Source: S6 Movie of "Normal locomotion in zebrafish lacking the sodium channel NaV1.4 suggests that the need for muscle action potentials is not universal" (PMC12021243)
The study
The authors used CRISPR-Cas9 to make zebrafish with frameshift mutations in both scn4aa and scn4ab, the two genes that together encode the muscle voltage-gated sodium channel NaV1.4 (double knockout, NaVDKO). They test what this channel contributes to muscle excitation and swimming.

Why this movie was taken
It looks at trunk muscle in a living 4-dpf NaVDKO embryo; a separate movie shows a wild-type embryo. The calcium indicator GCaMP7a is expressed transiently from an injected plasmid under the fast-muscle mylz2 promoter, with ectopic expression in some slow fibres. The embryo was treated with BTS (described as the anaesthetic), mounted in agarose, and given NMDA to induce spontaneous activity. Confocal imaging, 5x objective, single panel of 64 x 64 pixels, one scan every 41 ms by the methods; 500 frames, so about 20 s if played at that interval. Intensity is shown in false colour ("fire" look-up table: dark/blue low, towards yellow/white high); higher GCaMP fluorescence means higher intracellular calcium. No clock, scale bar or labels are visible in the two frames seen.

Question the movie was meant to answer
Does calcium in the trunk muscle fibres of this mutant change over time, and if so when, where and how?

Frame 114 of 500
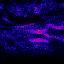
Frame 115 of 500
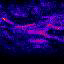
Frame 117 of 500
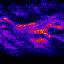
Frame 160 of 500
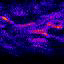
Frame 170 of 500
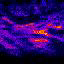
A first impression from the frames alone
Muscle expected to lack NaV1.4 still makes abrupt, widespread and repeatable calcium rises. The frames show abrupt rises from rest (114-117), renewed rises before full decay (170-172), and the largest response late in the recording (371-385), so excitability does not visibly run down. From known physiology, NaV1.4 is the usual link between endplate and CaV1.1/RyR1. The inference is that dense synaptic depolarisation along each fibre substitutes for the spike. Voltage was not measured, so another inward current remains possible.

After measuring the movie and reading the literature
Muscle without its sodium channel still signals calcium
In one living zebrafish embryo lacking its muscle sodium channel, trunk muscle still lights up with abrupt, repeated calcium rises, which is what the paper that made the movie already reports, plots and explains.

What this movie cannot show comes first: voltage was not recorded, acetylcholine receptors were not blocked, and TTX, DHPR and RyR were not tested in this embryo. The calcium rises are seen; their cause is inferred. It is one embryo, and there is no second mutant calcium movie.

The rises are real. Muscle is quiet for 113 frames, then brightens in abrupt steps (114-137), again at 170 before full decay, and in a second burst (349-378). Across 10 major steps and 8 regions, 79 of 80 exceed the largest step seen at rest; the lower-left region fails at 130-133. Neighbouring regions share scattered light, so this is not 80 independent tests. Background is flat and drift is about a pixel or less. The second burst is higher in 7 of 8 regions, by about 5% in the whole frame, and is a pile-up of steps; one region is lower. So there is no visible run-down, but 'largest late' is slight.

Lower muscle seems to light first in 4 of 10 major steps, weakly in 2 more. The dividing row moves between events, as expected from a top-to-bottom scan, so this is not evidence of a travelling wave. The two-stage rise at 370-371 does not fit that account and is unexplained.

Wild-type muscle shows similar rises in the one movie available, but age, starting brightness and saturation prevent an amplitude comparison. Both isolated-fibre movies brighten, with and without TTX.

The mechanism is well supported by other experiments. In 24 mutant cells from seven fish the paper finds no inward sodium current, and it finds no calcium current, substitute channel or synapse remodelling. About 12-13 release sites on fibres about 0.1 mm long are predicted to depolarise the whole fibre enough to activate the voltage sensor, though the model assumes all sites release together and uses frog resistivity. An independent group agrees, with another mutant line.

One qualification: the authors label the lower band slow, and slow fibres are reported to lack this channel anyway. The oblique fast fibre carries the argument.

The finding is the paper's own: text, S6D trace of this recording, and explanation. Nothing in it is new. The only leftover is that the small steps at 153 and 326 reach 3 and 4 of 8 regions; the later is visible in the published trace, and selective fast-fibre recruitment is known.

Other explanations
1. Residual sodium or calcium spike: about 0.05. For: no voltage record here; cacna1ia is raised. Against: no inward sodium or calcium current in mutant myocytes, and negligible cacna1ia expression.
2. Calcium entry through acetylcholine receptors as the main source: about 0.06. For: slow-fibre receptors are reported calcium-permeable. Against, in fast fibres: the source paper cites low permeability. Not separable in this movie.
3. Mistaken genotype of this embryo: about 0.02. The line's two frameshifts are sequenced; in the passages read I found no genotyping statement for this individual.
4. Movement, focus or display artefact: about 0.01. Background is flat, drift is about 1 px or less, rises are several fold, and the authors' traces match.
Scattered light could account for part of the spread between regions, but not for the rises themselves.

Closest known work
Nearest: PMC12021243 (source, opened): same movie, same result, same explanation. Nothing is left as new in the main finding.
PMC12604801 (opened, passages): separate scn4aa;scn4ab mutants with normal locomotion and escape; TTX-insensitive and voltage-graded calcium signals in isolated wild-type adult fibres; endplates about 14 um apart. Differs: no in vivo calcium imaging of mutants in the passages read.
PMC12646802 (opened, passages): slow fibres lack NaV and action potentials; calcium entry through their receptors contributes early. No NaV1.4 knockout in the passages read.
PMC11697752 (opened, passages): selective, spatially ordered recruitment of fast fibres in larvae. Bears on the partial steps at 153 and 326; no NaV knockout in the passages read.

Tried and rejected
Propagation of calcium across the trunk: not supported. The lag is clear in 4 and weak in 2 of 10 major steps, always lower rows first, with a dividing row that moves; scanning explains this, except at 370, which stays unexplained (perhaps two events). My first report said most events lack a lag; that was too strong.
Rises confined to one fibre at 153 and 326: narrowed, since dorsal and central regions also pass.
'All regions rise in all major events': corrected to 79 of 80.
Graded mutant against all-or-none wild type: not comparable, as wild-type regions saturate in 17-52% of pixels at peak and start bright.
Movement and display artefacts: checked and rejected.
A check's rest comparison had a coding error and is discarded.

